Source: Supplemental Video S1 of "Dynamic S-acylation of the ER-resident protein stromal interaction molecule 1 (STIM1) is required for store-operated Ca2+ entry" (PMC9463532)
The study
The authors ask whether STIM1, a calcium sensor protein of the endoplasmic reticulum (ER), is modified by S-acylation (reversible attachment of fatty acids to cysteine), and whether its only cytosolic cysteine, C437, matters for its work with the plasma membrane calcium channel Orai1. They compare normal (WT) STIM1 with a C437S mutant.

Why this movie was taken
It belongs to the live imaging of Orai1 and STIM1. HEK293 cells lacking STIM1 and STIM2 were transfected with WT Orai1-YFP (green) and STIM1-mRFP (red); overlap looks yellow. The movie is most likely the WT STIM1 case, judged from the order in which the videos are cited; the frames do not name the STIM1 version. TIRF microscopy shows only the part of each cell close to the coverslip. Thapsigargin (TG), which empties ER calcium stores, is added in calcium-free solution; the on-screen label gives 86.11 s. The printed clock runs from 0 to about 606 s. The methods state one image every 10 s for 8 min, which does not match exactly. Scale bar 10 µm.

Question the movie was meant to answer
Do the distributions of Orai1 and STIM1 near the coverslip, and their overlap, change after TG, and if so when and how?

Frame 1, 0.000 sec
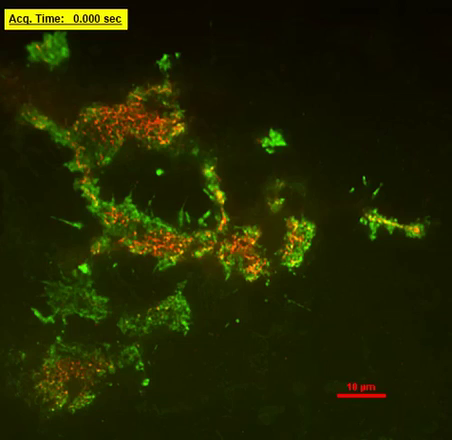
These HEK293 cells, which lack their own STIM1 and STIM2, carry a rebuilt store-operated calcium entry system. STIM1-mRFP spans the ER membrane and senses calcium in the lumen, while Orai1-YFP forms the calcium channel in the plasma membrane. From other work, full stores keep STIM1 folded and inactive, moving through the ER and partly along microtubules. When stores empty, STIM1 loses its bound calcium, oligomerises, extends and collects at ER-plasma membrane junctions, where it traps and opens Orai1. Thapsigargin will block the SERCA pump so that calcium leaks out of the ER; without external calcium, the movie can follow this assembly but not calcium entry itself.

Before the drug, the two proteins largely keep to their own membranes. Orai1 covers the adherent footprints out to their margins and fine, filopodium-like projections, where STIM1 is scarce. STIM1 lies further inside as short threads and grains, as expected for ER close to the coverslip. Expression varies: some footprints have Orai1 with little STIM1. The proteins already coincide at some spots and along narrow processes, perhaps because of pre-existing junctions or overexpression, or simply because ER and plasma membrane overlie each other within the TIRF layer. Any response must therefore be judged against this baseline.

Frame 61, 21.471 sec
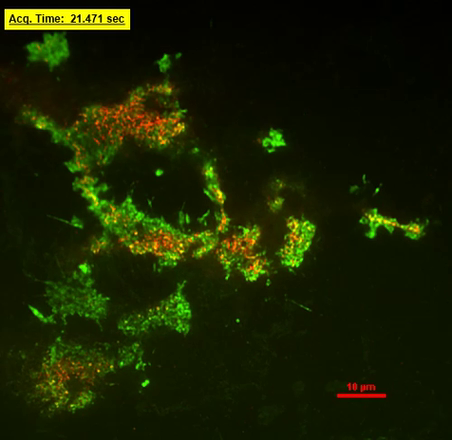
With stores presumably still full, since thapsigargin is not due until about 86 s, the system stays at rest: STIM1 and Orai1 keep their separate territories and no new junctional clusters form. STIM1 remains as short threads and grains in the interior of the strongly expressing cells, although the individual pattern shifts between time points. That is what ER tubules sliding and reshaping near the coverslip would produce, probably along microtubules. The spots shared with Orai1 persist but do not clearly multiply, so this overlap exists without store depletion.

The plasma membrane is also active. Orai1 marks small projections at the cell margins that change shape or fade within 20 s, probably actin-driven protrusion and retraction or movement into and out of the TIRF layer. Orai1 brightens by roughly 5-20% in every footprint, while STIM1 rises less in most of them. Because cells and isolated patches brighten together without a stimulus, a slight change in focus or illumination is likelier than recruitment of channels; the darker background is only a display change.

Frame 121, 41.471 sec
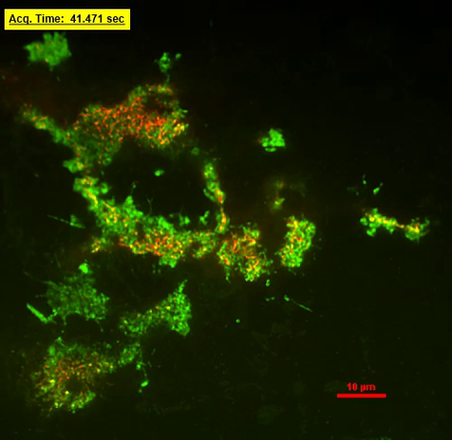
STIM1 and Orai1 are still in their resting arrangement about 45 s before thapsigargin is due. STIM1 keeps its short threads and grains in the cell interiors, and Orai1 still reaches beyond it to the margins. Spots where both coincide look slightly more conspicuous in the central band of cells and near the rim of the lowest cell, but STIM1 threads persist around them. Orai1 has brightened by about another 10% in most cells while STIM1 has hardly changed, so more Orai1 signal over the same ER explains these spots better than STIM1 activation. Apparent overlap can therefore drift upward without the drug.

The clearer change is in the plasma membrane. Along the central cells' edge facing the cell-free gap, several slender Orai1-marked projections shorten, fade or become blunt lobes, while thin ones appear nearby. This is probably ordinary actin-driven edge turnover, although projections lifting out of the TIRF layer would look similar. The larger footprints hold their positions, so the cells remain attached.

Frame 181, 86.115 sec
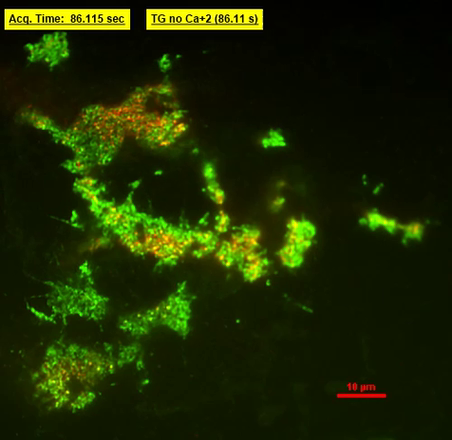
The thapsigargin label has just appeared, and the cells may be at the very start of store depletion, but they do not yet show a STIM1-Orai1 response. Recording paused for about 35 s before this image, presumably to change the solution, so the true exposure could be anywhere from almost none to tens of seconds. In other work, STIM1 clusters generally build over tens of seconds to minutes as the ER leaks calcium.

STIM1 threads are less distinct in the upper and central cells and their colours blend more with Orai1, but discrete bright spots holding both proteins have not multiplied: their number is unchanged in the upper cell and lower in the central and lowest cells. STIM1 detail softens most in the right-hand cells, so uneven defocus after the addition explains the blending better than early oligomerisation. Orai1 brightens again over the pause, by roughly 10-15% in most cells, and looks grainier in some left-hand footprints, still without matching STIM1 clusters.

At the cell margins, some Orai1-marked lobes shrink or thin, continuing earlier edge turnover or reflecting disturbance by the new solution. Persistence and growth of the shared spots would point to true junctional assembly.

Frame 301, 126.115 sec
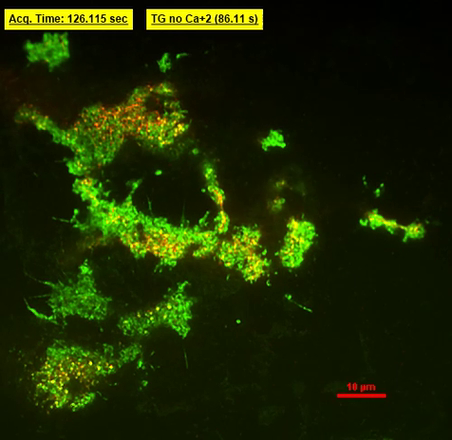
The ER stores are probably emptying enough for STIM1 to begin assembling with Orai1 at ER-plasma membrane junctions, about 40 s after the thapsigargin label. In the lowest cell, spots containing both proteins brighten gradually from about 96 s; in its neighbour just above they hold until 106 s and then strengthen over the last 20 s. Several persist in place. Stationary, growing spots fit STIM1 oligomers being held at junctions and capturing diffusing Orai1. Recovering focus, obvious in the right-hand cells, contributes to the first step, but does not easily explain such selective, continuing growth.

The response is uneven. The upper cell keeps much STIM1 outside the shared spots, as short threads and grains, so assembly is partial. The neighbouring STIM1-poor footprint forms no comparable spots although its Orai1 remains just as grainy, which suggests that Orai1 clustering needs STIM1 and that graininess alone is not assembly.

Slender Orai1-marked projections extend from the central cells into the gap, so edge turnover continues.

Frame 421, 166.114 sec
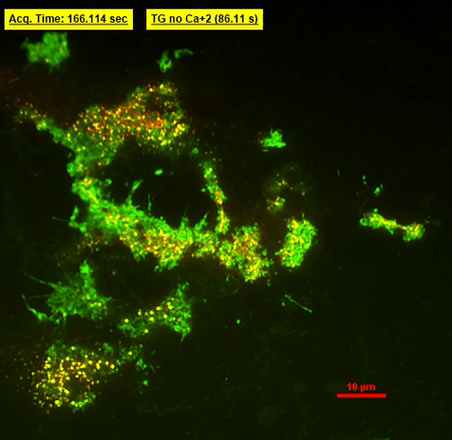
STIM1 and Orai1 are now clearly assembling at ER-plasma membrane junctions, about 80 s after the thapsigargin label, as falling ER calcium probably drives more STIM1 into active oligomers. In the lowest cell, shared spots multiply and brighten steadily while Orai1 between them fades. That fits a diffusion trap, with mobile channels captured by STIM1; bleaching or defocus could dim the membrane but would not enlarge spots. In the neighbour just above, the same few spots stay in place and strengthen as new ones join, so junctions act as fixed collection sites.

The upper cell follows later: its STIM1 threads give way to discrete spots, many containing Orai1, mostly in the last 20 s, although some STIM1 remains apart. The crowded central cells become more punctate but keep extensive diffuse Orai1.

The STIM1-poor footprint, still without such spots at 126 s, gains a few near one edge, mainly after 146 s. It is a late, weak responder, probably limited by scarce STIM1.

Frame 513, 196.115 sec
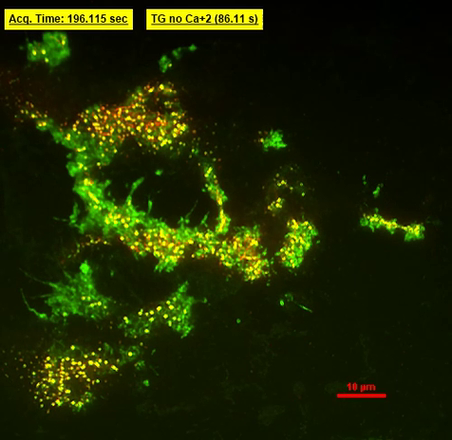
STIM1-Orai1 assembly is spreading from the early responders to most of the remaining cells, about 110 s after the thapsigargin label, presumably as more stores fall below the level that keeps STIM1 inactive. In the crowded central cells the grainy overlap resolves step by step into discrete, brighter shared spots, and the upper cell gains more too. The sharpest relative rises are in late responders: the Orai1-rich footprint at the upper left edge, which had little STIM1, gains several distinct spots from about 176 s, and the faint cell right of the gap sharpens into spots.

The lowest cell adds little, so its supply of free junctions or mobile protein may be running down. Its neighbour adds almost no new spots, but those it has still gain STIM1 strongly, so there sites rather than protein may be limiting. In the STIM1-poor footprint the same few spots persist and brighten amid abundant diffuse Orai1, supporting STIM1 as the limiting partner.

The upper cell still has STIM1 threads between its spots, perhaps because STIM1 exceeds available Orai1 or junctions. Orai1-marked projections into the gap remain largely free of spots, probably because little ER reaches them.

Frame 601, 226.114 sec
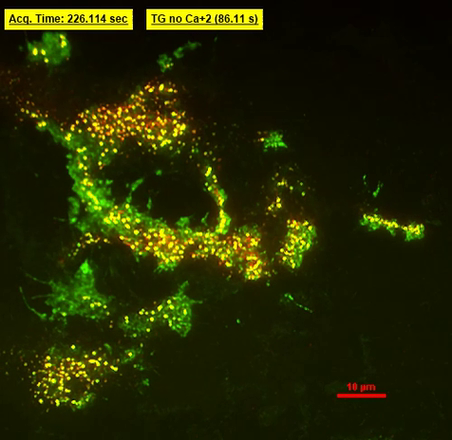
STIM1 and Orai1 keep concentrating at ER-plasma membrane junctions about 140 s after the thapsigargin label, and assembly is now advancing mainly in the later-responding cells. The strongest growth is in the Orai1-rich footprint at the upper left edge, where about five spots enlarge in place, from under 1 µm to more than 1 µm across, with few additions. In the central cells, spots containing both proteins become brighter and better separated. The Orai1-rich arm left of the gap gains a scatter of distinct spots, mostly within the first 20 s, so STIM1 is probably reaching or activating at junctions there later. The upper cell converts more of its STIM1 threads and grains into shared spots, although some STIM1 stays apart.

Diffuse Orai1 dims between spots, as capture from a mobile pool would predict. However, it also dims in the STIM1-poor footprint, which gains few if any spots, and in the spot-free projections, so bleaching or slight defocus must contribute; dimming alone is weak evidence for trapping.

The lowest cell keeps nearly the same pattern of spots, consistent with assembly there approaching a plateau.

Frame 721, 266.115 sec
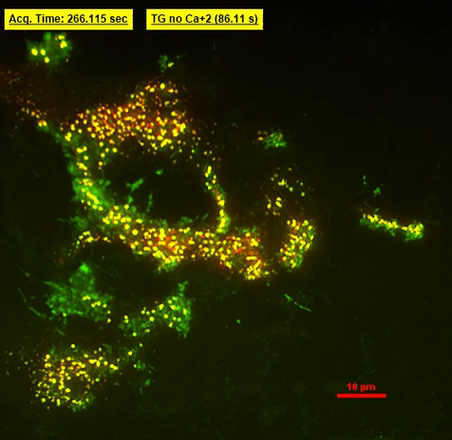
STIM1 and Orai1 are now mainly consolidating at existing ER-plasma membrane junctions, about 180 s after the thapsigargin label. In the central cells and the Orai1-rich arm beside the gap, most shared spots stay in place and stand out as rounder and better separated, with only a few clear additions. The lowest cell and the STIM1-poor footprint keep nearly the same pattern. Such stable positions suggest that most usable junctions are occupied.

Not all STIM1 is captured: short STIM1-rich threads appear or shift between spots in the central cells, so some protein still lies along ER tubules near the coverslip. STIM1 there probably exceeds the available Orai1 or junctions.

Diffuse Orai1 keeps fading gradually, including in footprints and projections with few spots. The arm's outer lobes and the small patch above the upper cell also shrink, so edge retraction or lifting out of the TIRF layer, together with bleaching, probably adds to any capture by STIM1.

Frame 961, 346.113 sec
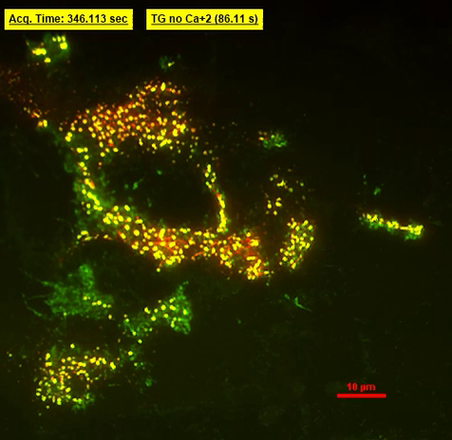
STIM1 and Orai1 hold their junctional assemblies about 260 s after the thapsigargin label, and the remaining change is mostly reorganisation of clusters rather than new assembly. Sustained clusters are expected, because blocked SERCA and calcium-free solution leave the ER little means to refill and return STIM1 to rest. Most shared spots in the central and upper cells stay in place, while the row in the STIM1-poor footprint shifts together by roughly 0.4 µm. In the lowest cell the outer margin begins to draw in and small outlying spots there drop out. Junctions therefore probably travel with their cell's edge or cortex.

Elsewhere neighbouring spots become closer or touch: in the Orai1-rich footprint at the upper left edge, where clusters also keep growing, in the narrow process beside the gap and in the far-right cell. Junctions there may be enlarging or fusing, although narrowing of the footprint or limited resolution could also bring spots together.

STIM1 threads persist between spots in the central cells, so capture remains incomplete even with prolonged depletion. Diffuse Orai1 fades further, and the projections into the gap shrink to fragments. Because these hold few or no clusters, edge retraction or lifting, plus bleaching, explains their loss better than trapping.

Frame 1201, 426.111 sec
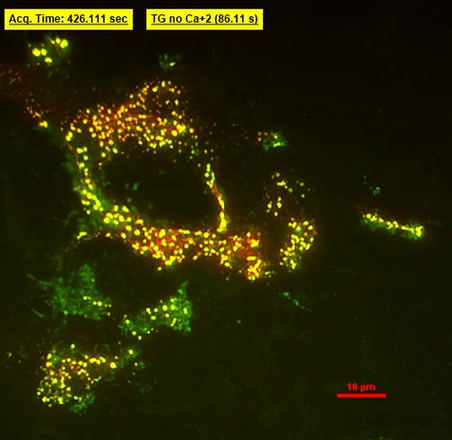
STIM1 and Orai1 remain in their junctional assemblies about 340 s after the thapsigargin label, so the response has reached a plateau. Most shared spots in the central cells, the upper cell and the lowest cell's neighbour keep their positions, as expected if the ER cannot refill. Local remodelling continues. In the Orai1-rich footprint at the upper left edge, clusters touch and separate again, but their total area stays near 9 µm² and their number hardly changes, so they are rearranging rather than growing or lastingly merging. The lowest cell's outer margin draws in by a further half micrometre or so, bringing its clusters closer together.

The ER itself stays mobile. Distinct STIM1 threads with little Orai1 appear in the arm and in the narrow process beside the gap, and last several tens of seconds; thinner, fainter ones come and go in the upper left footprint. They probably mark ER tubules sliding along microtubules and carrying STIM1 not held at junctions; fading Orai1 may also make them easier to see.

Diffuse Orai1 and the thin projections fade further without matching new spots, so bleaching and edge retraction remain likelier causes than continued capture.

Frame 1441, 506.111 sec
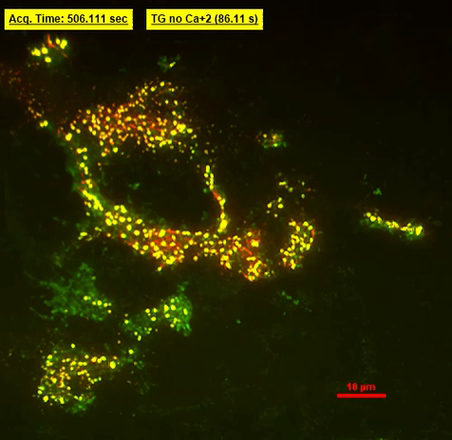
STIM1 and Orai1 stay at their plateau about 420 s after the thapsigargin label, held in established junctions while the surrounding ER keeps moving. The row of shared spots in the STIM1-poor footprint, and most spots in its neighbour and the central cells, keep their places, so most junctions remain anchored for minutes under sustained depletion.

The clearest change is in the Orai1-rich footprint at the upper left edge. Only thin, faint STIM1 threads lie between its large clusters at 426 s; a bright stub appears by 466 s and a strong, branched thread stands out from 486 s, while the clusters barely move. An ER tubule has probably slid or dropped into the TIRF layer carrying untrapped STIM1. Its quick brightening argues against fading Orai1 simply unmasking it. Another thread sharpens near the far end of the central cells. Depletion therefore leaves some STIM1 in mobile ER, perhaps because nearby junctions or Orai1 are already occupied.

Thin Orai1-marked projections continue to fragment without new clusters, consistent with retraction, lifting or bleaching.

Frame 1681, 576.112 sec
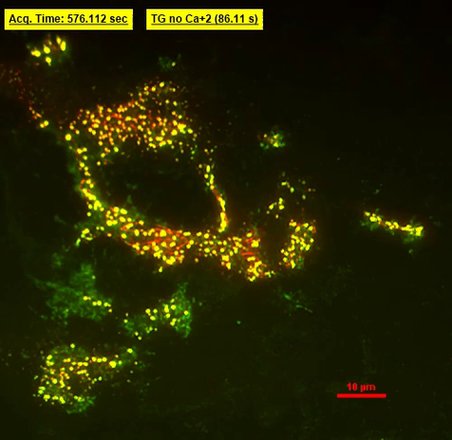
STIM1 and Orai1 remain clustered at ER-plasma membrane junctions about 490 s after the thapsigargin label, with no sign of disassembly, as expected while SERCA stays blocked and the stores cannot refill. Most shared spots in the central cells, the STIM1-poor footprint and its neighbour keep their places.

Uncaptured ER continues to move around them. In the Orai1-rich footprint at the upper left edge, the STIM1 thread between the clusters stays bright to about 536 s, then dims to faint remnants by 576 s, while the clusters stay. Its rise and fall supports an ER tubule passing through the TIRF layer rather than STIM1 being unmasked. In the central cells, longer STIM1 threads stand out between the spots, most clearly at the end, so a mobile STIM1 pool persists.

Near the arm beside the gap, a small side process rearranges its few shared spots, and its outer tip brightens with Orai1 more than STIM1. Some junctions and membrane therefore move locally, probably with the cell edge. The arm's outer Orai1 fringe fades without new clusters, again favouring retraction, lifting or bleaching.

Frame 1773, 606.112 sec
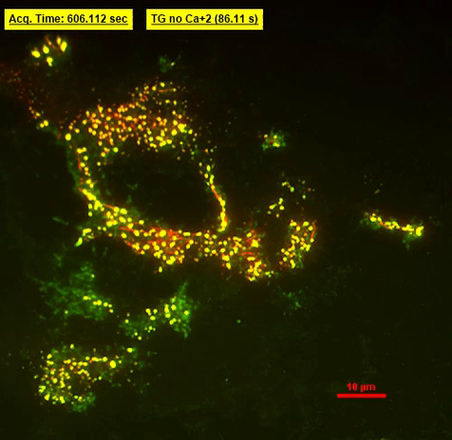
STIM1 and Orai1 end the recording still clustered at ER-plasma membrane junctions, about 520 s after the thapsigargin label, while uncaptured ER keeps moving around them. The row of shared spots in the STIM1-poor footprint, and most spots in its neighbour and the central cells, hold position, so there is still no sign of disassembly under sustained depletion.

A STIM1 thread emerges where the arm joins the central cells and lengthens between the clusters over the last 20 s. Others show along the arm and at the outer edge of the central group, and short threads brighten again between the large clusters of the upper left footprint. These are probably ER tubules sliding along microtubules or dipping into the TIRF layer, carrying STIM1 that junctions have not captured. Clusters beside them stay put, so the two STIM1 pools coexist.

The Orai1-marked projection fragment below the central cells rearranges and loses its thin outer string without forming clusters, fitting continued edge turnover, retraction or lifting.

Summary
STIM1-mRFP in the ER membrane senses luminal calcium, and Orai1-YFP forms the plasma membrane channel. From other work, thapsigargin blocks SERCA, stores leak empty, and STIM1 oligomerises at ER-plasma membrane junctions, where it traps Orai1 (reviewed in PMC10758431). From 0 to 51 s the proteins largely kept to their own territories: STIM1 formed interior threads and grains, and Orai1 reached the margins, with some baseline overlap. Orai1 brightened in every cell before the drug, by about 15-45% over 0-51 s, while STIM1 changed much less. At 86 s, as the thapsigargin label appeared, there was no response. By 126 s shared spots were growing in the lowest cell and its neighbour; they were unmistakable by 166 s and had spread to most cells by 196-226 s. After about 266 s assembly slowed to a plateau, with growth continuing to about 346 s in the upper left footprint. Most clusters lasted to 606 s, fixed in the upper cell but drifting by about half a micrometre in the lowest cell and the STIM1-poor footprint as their edges moved. Some STIM1 stayed in moving threads between clusters. Diffuse Orai1 rose until the drug, then faded from about 200 s, probably through capture plus bleaching and edge retraction.

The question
Yes: both proteins redistribute into shared, discrete, mostly stationary spots after thapsigargin. The movie answers this clearly for whether and how, and partly for when. The 0 and 86 s frames show the mainly separate baseline, 126-226 s the assembly, and 426-606 s its persistence. The fine patterns of the two proteins in the upper cell go from moderately correlated (about 0.55-0.6) before the drug to almost matching (about 0.93) by 226 s. The lowest cell starts within about 10-40 s of the label and is half complete by about 60 s; other cells reach half between about 90 and 120 s, the upper left footprint among the last. Images 10 s apart, a recording gap of about 35 s, and refocusing blur the exact start. The movie has no vehicle control and no calcium readout, so it shows assembly, not channel opening. A companion movie in the same calcium-free layout already has closely overlapping spots before thapsigargin and changes much less, so the resting state varies between cells or constructs; its construct is not named here. This movie cannot test C437 or S-acylation without an identified mutant, and the STIM1 version itself is inferred.

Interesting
STIM1 threads persist between stable clusters after assembly, and in the upper left footprint one brightens from about 466 s, dims by 576 s and returns. A mobile STIM1 pool may escape capture because junctions or Orai1 are saturated, or because STIM1 stays tied to microtubule ends, where it joins EB proteins in linking ER tubules to growing tips (PMC7090928). I am fairly sure of the threads but unsure of the cause; fading Orai1 may partly unmask others. An ER luminal marker, nocodazole, or varied Orai1 dose would help.

The STIM1-poor footprint responds late, with a few spots confined near one edge. Scarce STIM1 probably limits assembly, and ER contact may restrict where it occurs. The pattern is clear, but it is one footprint. Onset and cluster number could be plotted against each cell's STIM1:Orai1 ratio, with a junction marker.

In the upper left footprint, about five spots formed by 186 s grow mainly in place, their total area rising roughly fourfold by 346 s and then holding. Neighbours touch and part again, so this looks like growth of a few junctions more than lasting fusion; display saturation makes the sizes approximate. Large clusters may arise because Orai1 is plentiful and junctions few. Super-resolution tracking and membrane and junction markers could test this.

